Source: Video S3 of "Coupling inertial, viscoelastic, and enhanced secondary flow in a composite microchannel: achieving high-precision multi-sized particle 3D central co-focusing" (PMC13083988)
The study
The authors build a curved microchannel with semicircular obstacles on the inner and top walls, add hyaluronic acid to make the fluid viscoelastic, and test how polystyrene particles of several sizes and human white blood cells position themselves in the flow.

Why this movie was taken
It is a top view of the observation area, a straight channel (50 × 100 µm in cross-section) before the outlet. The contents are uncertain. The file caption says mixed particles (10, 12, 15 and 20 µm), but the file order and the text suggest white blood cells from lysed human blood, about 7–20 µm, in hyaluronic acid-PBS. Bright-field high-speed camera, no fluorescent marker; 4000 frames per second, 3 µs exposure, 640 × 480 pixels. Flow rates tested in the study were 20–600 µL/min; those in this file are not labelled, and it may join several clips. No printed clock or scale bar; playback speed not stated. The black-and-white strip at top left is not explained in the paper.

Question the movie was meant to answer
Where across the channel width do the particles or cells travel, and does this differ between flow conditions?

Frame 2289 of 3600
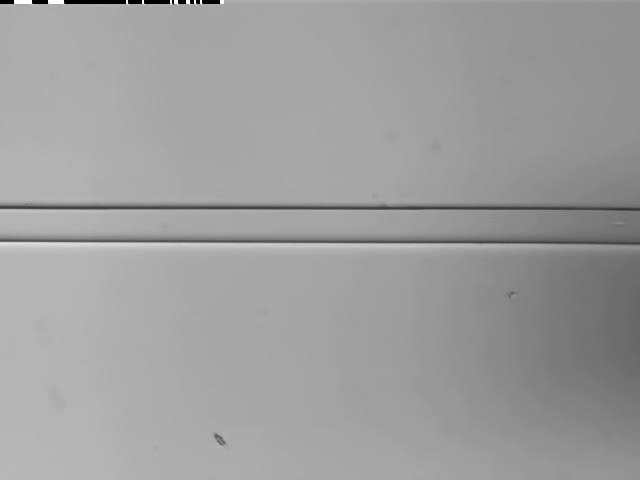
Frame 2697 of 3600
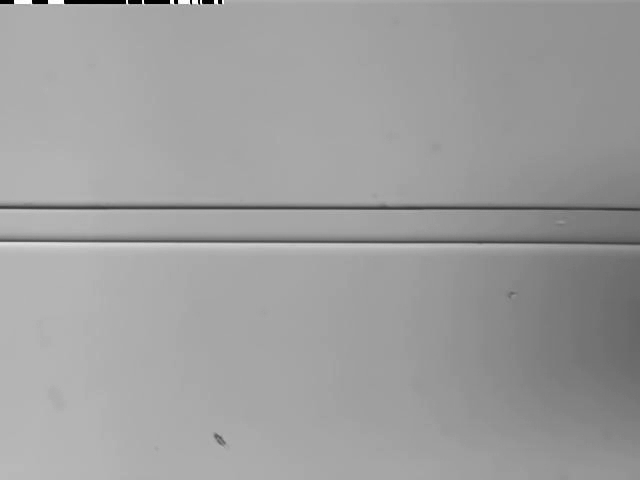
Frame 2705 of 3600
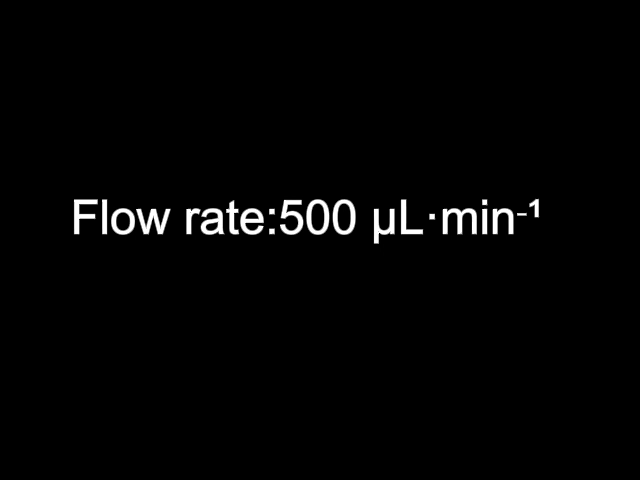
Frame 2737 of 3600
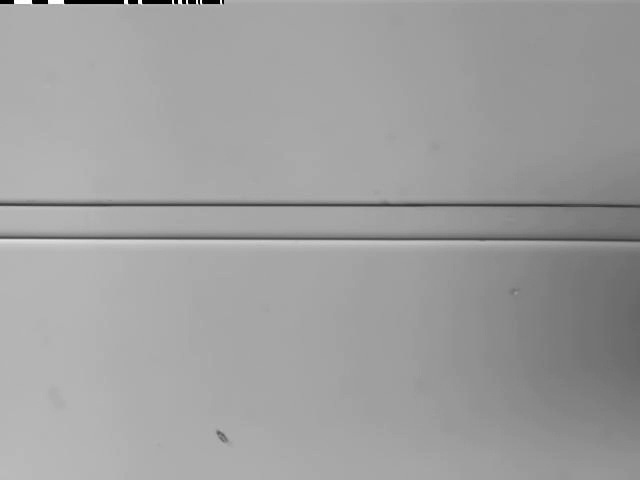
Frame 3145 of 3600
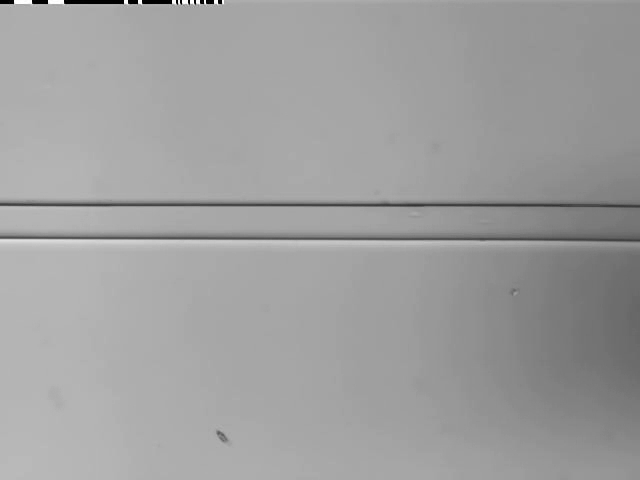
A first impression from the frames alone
Leukocytes lose their central band at high flow although beads reportedly keep theirs. By the notes' counts, scatter rises from about 4–5 µm at 20 and 200 µL/min to about 9 µm at 400 and 11 µm at 500–600, with cells between about 16 and 88% of the width. The sheets agree: cells run beside a wall at frames 2786 and 3089 and nearer mid-channel at 3290 and 3391. In the notes, companion beads stay within 4–5 µm at every rate. Soft cells would be expected to feel an extra drift away from walls (established for deformable particles), so wider scatter than rigid beads is the opposite of the simplest prediction. Guesses: small leukocytes below the bead size range escape elastic centring; stretched cells feel different lift; or the cell suspension has weaker elasticity, for example from different salt, residual lysis buffer or shear-degraded hyaluronic acid.

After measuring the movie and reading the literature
Fast flow scatters white blood cells
In one recording, white blood cells that travel near the middle of a small channel at slow flow spread across its width at 400 µL/min and above (44 of 135 far from their average line, against 12 of 270 plastic beads), which the authors already report.

The tests that would name a cause, 7-9 µm beads, fixed cells and rheology of the cell sample, cannot be run from these movies. What follows is what is seen.

White blood cells in hyaluronic acid solution stay near the middle of the channel width at slow flow and lose that band at fast flow. The cards confirm white blood cells, top view, 20 to 600 µL/min. At 400-600 µL/min, 44 of 135 detected cells lie more than 10 µm from their median line, against 41 of 351 at 20-200 and 12 of 270 beads at the same fast rates. Spread rises from 4.3-6.8 µm to 9.6-10.8 µm, with the step between 300 and 400; it differs from slower cells (p at most 5e-6) and from the smaller half of the beads (p at most 5e-4). The slow baseline is looser than the first reader wrote.

Missed central cells do not explain it. Real cells pasted at reduced contrast are recovered about equally at centre and side, and beads dimmed to cell contrast keep their band. An equal strip outside the channel gives no detections. Fewer cells are found at fast flow, each rate has one clip, and thinning to every tenth frame leaves too few cells to judge.

The contrast with beads holds for the width only. In the side view, beads also spread with flow, 5.5 µm at 50 to 16.3 at 600. Cells spread there too, but with 17-19 detections per rate and a fall from 20.7 to 12.7 between 400 and 600.

The source paper reports this. It says cells deviate from the centre above 300 µL/min, shows it in Fig 8a, plots falling efficiency in Fig 8b and notes that cells focus less well than mixed beads. It proposes shear thinning, flattening and secondary flow, plus a broad size range.

The causes remain open. Smaller beads scatter more than larger ones, which favours size, yet small- and large-looking cells scatter alike at 500 and 600 and the larger ones more at 400, which goes against it. Cells lengthen more than beads, but softer droplets stay nearer centre elsewhere. Fluid loss would have to be near total: 15 µm beads hold in 0.05% acid and fail only in plain buffer (Fig 4). Rigid beads defocus similarly in viscoelastic spirals.

Verdict: real, and already reported and explained by the authors. New here are the counts, the detection tests and the absent size trend.

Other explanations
1. Cell size below 10 µm alone (about 20%). For: WBCs start at 7 µm. Against: no size trend among cells. No bead under 10 µm was run in this device.
2. Different or degraded fluid in the cell sample (about 15%). For: in pure PBS, 15 µm beads lose top-view focus from 100-200 µL/min (Fig 4b). Against: 0.05% HA still holds them at 14-17 µm at all rates, so near-total loss of elasticity would be needed, and cells are still held at 300. Fig 4 used 15 µm beads, so it does not settle smaller cells.
3. Stretching alone (about 10%). For: elongation. Against: softer droplets shift less from centre in another channel; 3 µs smear and a dimmer bead clip weaken the elongation comparison.
4. Missed central or faint cells (about 5%). Against: pasting test and dimmed beads, which stay at 2.9-4.4 µm. Cells fainter than any detected remain possible.
5. Compression streaks, wall drift: affected my first detector, not the final one.

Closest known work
Nearest: PMC13083988 (opened, source): same movie, same scatter, same bead comparison and a proposed cause. Left as new: only the per-detection counts, the missed-cell and contrast tests, and the absence of a size trend among detected cells.
PMC8055915 (opened): rigid beads in viscoelastic spirals defocus as vortices strengthen, 10 µm more than 15 µm. Differs in channel, and no cell-bead contrast.
PMC7570260 (opened): cells focus less well than solid particles because of polydispersity and deformability; softer droplets of a given size shift less from centre.
PMC6680956 (opened): 0.2% HA, straight 100 x 50 µm channel; 13 µm beads unchanged from 100 to 500 µL/min. Lacks obstacles.
PMC9781382, PMC10241945: abstracts only.

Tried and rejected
Wrong rows in the first map. A loose detector counted codec streaks at 400 µL/min; replaced. Side-view walls misfitted; redone. The Levene test that stopped in a check was rerun in a check. Missed central cells (pasting) and low contrast (beads dimmed to cell level) rejected as the main cause. Size sorting among cells found no trend, against the size account. Thinning to every tenth frame left too few cells to use. Motion blur can lengthen a cell but cannot move it across the channel.

